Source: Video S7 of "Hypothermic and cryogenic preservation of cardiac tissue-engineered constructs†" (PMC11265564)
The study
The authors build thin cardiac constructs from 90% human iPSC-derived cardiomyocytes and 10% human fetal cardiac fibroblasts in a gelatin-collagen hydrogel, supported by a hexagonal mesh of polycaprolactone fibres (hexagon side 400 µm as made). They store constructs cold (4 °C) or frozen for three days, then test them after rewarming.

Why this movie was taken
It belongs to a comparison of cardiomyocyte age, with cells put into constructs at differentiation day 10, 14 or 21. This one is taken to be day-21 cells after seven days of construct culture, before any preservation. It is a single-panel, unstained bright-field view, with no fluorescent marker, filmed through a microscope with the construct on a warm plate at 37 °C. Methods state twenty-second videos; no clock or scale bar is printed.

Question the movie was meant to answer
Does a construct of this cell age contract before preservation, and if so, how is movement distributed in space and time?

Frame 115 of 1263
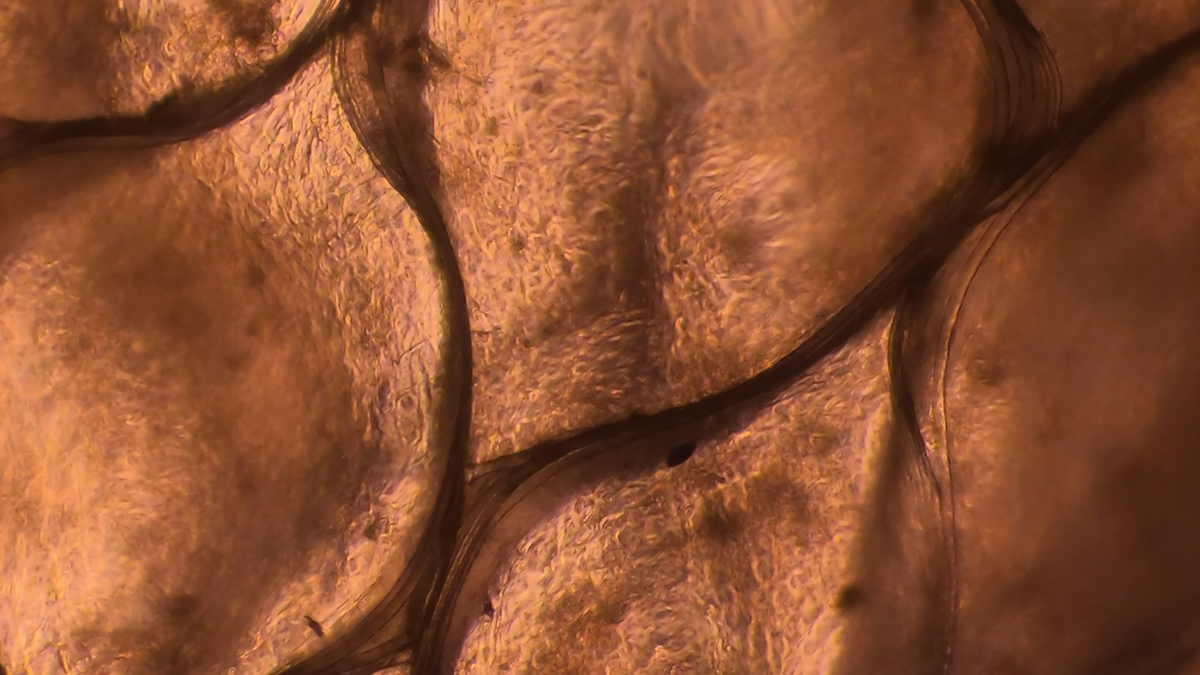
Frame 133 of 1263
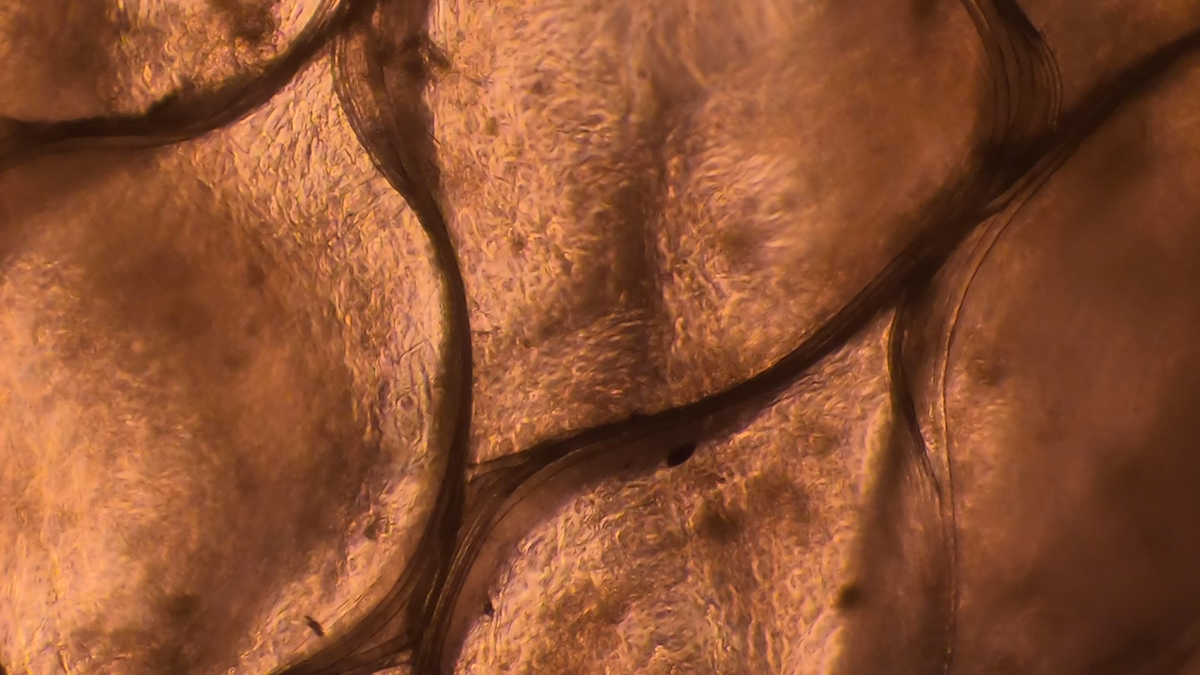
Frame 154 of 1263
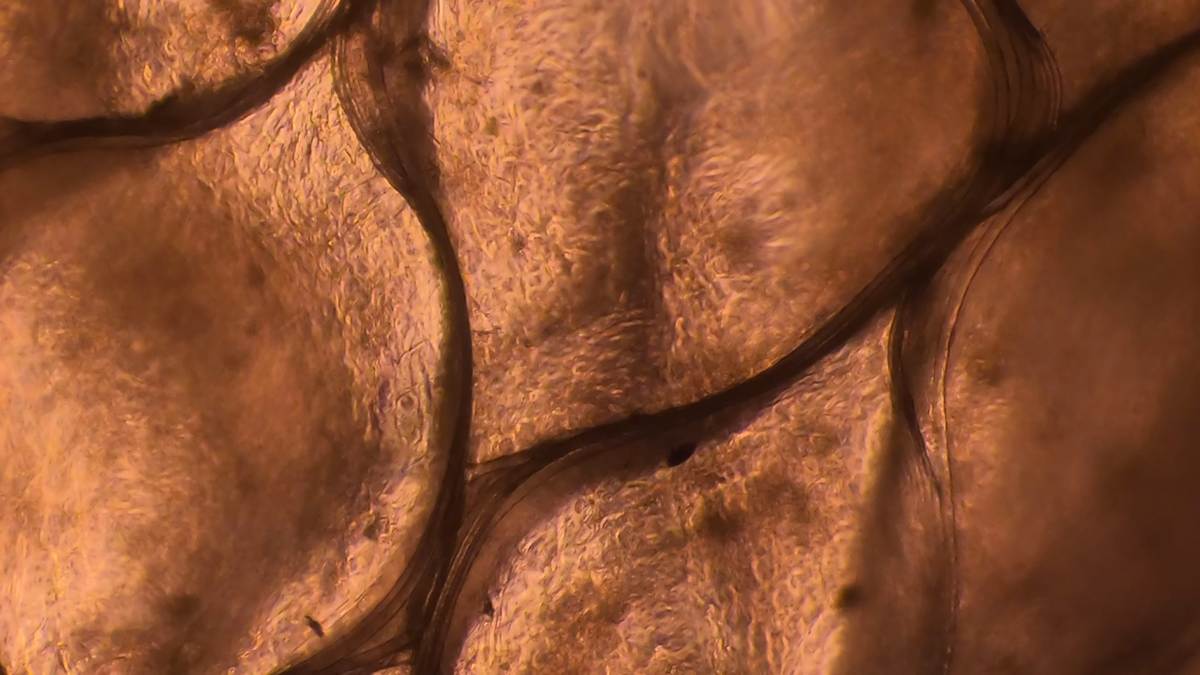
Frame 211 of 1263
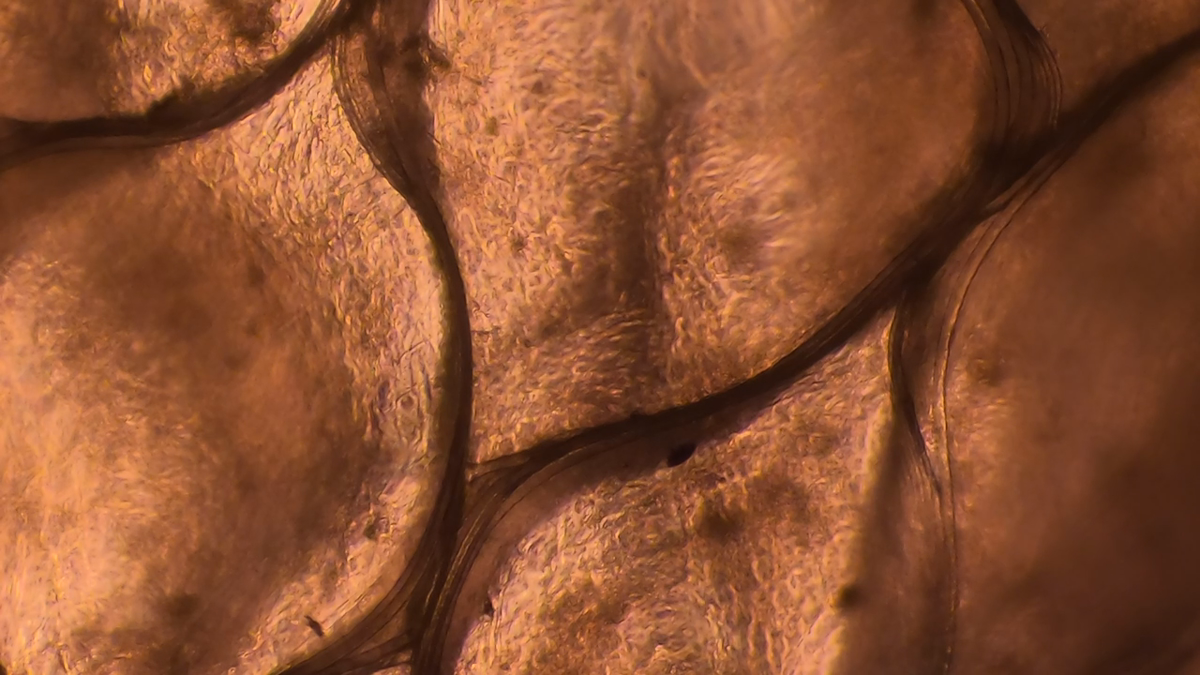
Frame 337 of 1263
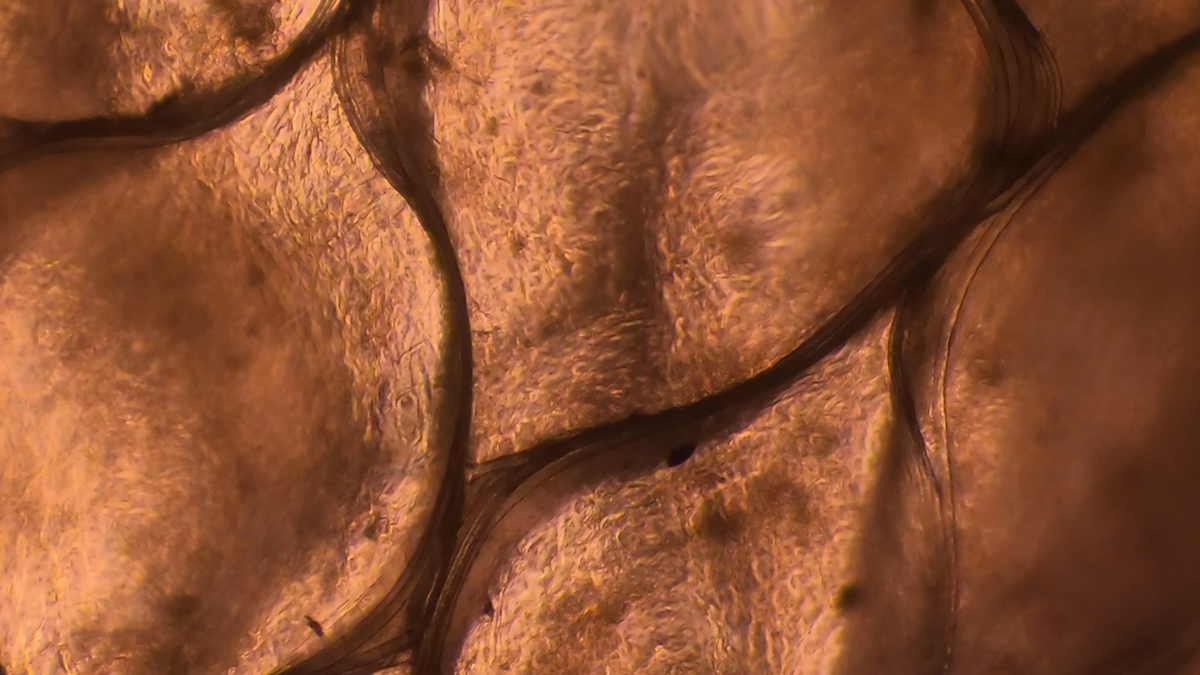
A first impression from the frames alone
Patch intervals fall into three groups, near 2:3:4, suggesting a faster hidden pacemaker with intermittent exit block. The logged peaks give intervals of 99, 105, 63, 105, 93, 99, 102, 129, 99, 93, 99 and 60 frames. They form a short group (60-63), a usual group (93-105) and one long interval (129), with none between. These sit near two, three and four times a unit of about 33 frames, roughly 0.5 s on the assumed clip length. Smooth pacemaker jitter would more naturally fill the gaps. Known biology: when a regular source drives tissue through a marginal connection, impulses drop out and intervals become multiples of the source period. Inference: a faster focus, out of view or too weak to see, drives the patch through a poor junction. This makes the notes' idea of impulses failing to enter the patch quantitative. There are only twelve intervals, the usual group has appreciable jitter, and the unit was chosen after seeing the data. The beat already under way at frame 1 may leave an interval that fits no group well.

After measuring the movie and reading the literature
Uneven heart-patch beats: hidden pacemaker neither shown nor excluded
One small patch of lab-grown human heart tissue beats with ten similar gaps, two short ones and one long one, but thirteen gaps in one patch cannot show whether a faster hidden pacemaker drives it, and ordinary irregular self-beating explains them as well.

The test that would decide this, voltage or calcium imaging or several minutes of recording, is not available. The tests that can be run do not establish a hidden pacemaker, and do not exclude one.

What is seen: one patch in one movie contracts strongly at the lower-left edge. Of 13 intervals, 10 last 93-105 frames, two are short (63.5, 59.8) and one is long (127.2), with none between. The beat cut by the first frame belongs to the usual group. Compression pulses every 30 and 60 frames do not set the beat times.

What is inferred: the first reader proposed a source three times faster whose impulses are mostly blocked. The spacing is too clean for simple bell-shaped jitter. But once a usual group and three strays are granted, multiples this good appear in 4.5-46% of simulations, and all three strays fall short of their predicted values. Beats fit a continuing clock no better than the same intervals shuffled (p 0.37-0.54). That would usually expose a perfect clock, but a source jittering by only one frame per cycle would be caught just 41% of the time. No second region follows the supposed clock. Motion at the missing beats is slightly above chance (p 0.076), and the order of intervals leans mildly towards a clock (p 0.17). Neither is convincing, but both lean the reader's way.

Other sites in the field move at about 66-72 frames, with no detected phase relation to the patch. One further rhythm near 60 frames proved to be a compression effect. An island with its own pacemaker, two early beats and one late one is the plainest account, about 60%. Occasional influence from another island is next.

Movie s012 of the same paper offers a contrast: one cluster contracts on exactly every second beat of a visible driver (ratio 1.999, SD 0.018), and another rhythm runs near 3:2 with slow drift. Missed beats can therefore occur in at least one of these constructs, with a much steadier driver, and simple ratios alone do not reveal a source at their common unit.

The paper plots only mean rates. It says Video S7 beats synchronously throughout, yet this file is patchy and s007 nearly uniform, so the cell age is uncertain. The nearest study opened, PMC4736407, found irregular beating in stem-cell cardiomyocytes with fibroblasts, looked for block in the intervals and found none. Nothing beyond one patch's interval list is new.

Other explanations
1. Faster hidden source with intermittent block (the first reader), about 16%. For: empty gaps, rough 2:3:4 ratios, points (c) and (d), and a real 2:1 cluster in s012. Against: multiples no better than chance given three outliers; no visible driver; rare intervals off by up to 0.19 of a unit. The sister 2:1 cluster is far tidier (ratio 1.999, SD 0.018), but its driver is also much steadier.
2. Occasional triggering or delay by another cluster, seen or out of frame, about 20%. For: 63.5 then a normal 104.8 looks like a reset; the short intervals resemble neighbours' cycles; the near 3:2 rhythm in s012 (ratio 1.496, R2 0.87, slow drift) shows simple ratios without a source at the common unit having been seen. Against: no phase relation found, with low power at 12 beats.
3. Codec or sampling artefact of the intervals, below 2%: onsets are not locked to the pulses. It does explain another trace: a site near x 84, y 24 (half-scale) has a 59.7-frame period and largely lost its regular rhythm after codec removal, so I do not count it as a beating site.
4. Pull from outside the field, about 2%: motion is localised.

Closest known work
Nearest opened: PMC4736407 (passages). Mouse ES-cardiomyocytes with adult cardiac fibroblasts beat very irregularly (interval variation 40.5%); the authors used Poincare plots to look for propagation block and found none. Same: irregular stem-cell cardiomyocytes with fibroblasts and the same question put to intervals. Differs: mouse, electrode recordings, adult fibroblasts.
PMC12900431 (opened, passages): paced hiPSC-cardiomyocyte spheroids, N:M locking and modulated parasystole. Differs: known stimulus.
PMC8178324 (opened, passages): video beat intervals of single cells and clusters, with wide variation. Differs: passages read make no claim of multiples.
PMC8920264 (opened, passages): shifting pacemaker sites in 2D cultures. Differs: location, not multiples.
PMC12905712 (abstract only): clinical sinoatrial exit block.
Left as new: only the interval list of one human patch, which does not establish block.

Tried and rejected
- Phase-locking to three neighbouring sites: none detected.
- Small twitches at the dropped-beat times: p 0.076, not decisive. My first version of this control counted the baseline excess in the injected z-scores, overstating sensitivity; a check corrects it.
- Field-wide search for the 33-frame grid: none outside the patch.
- A 32.9-frame spectral peak at a patch-edge block: ambiguous. It may be a harmonic of the roughly 100-frame beat; not independently tested.
- Peaks at 47 and 120-140 frames in a check: not traced to beating sites, not used.
- A check returned no output and was replaced by; some short gaps there in other movies are threshold double-counts.
- A slightly longer delay across the patch on the two early beats (2.2 and 2.9 frames, others 0.7-2.2): below the 3-frame sampling.

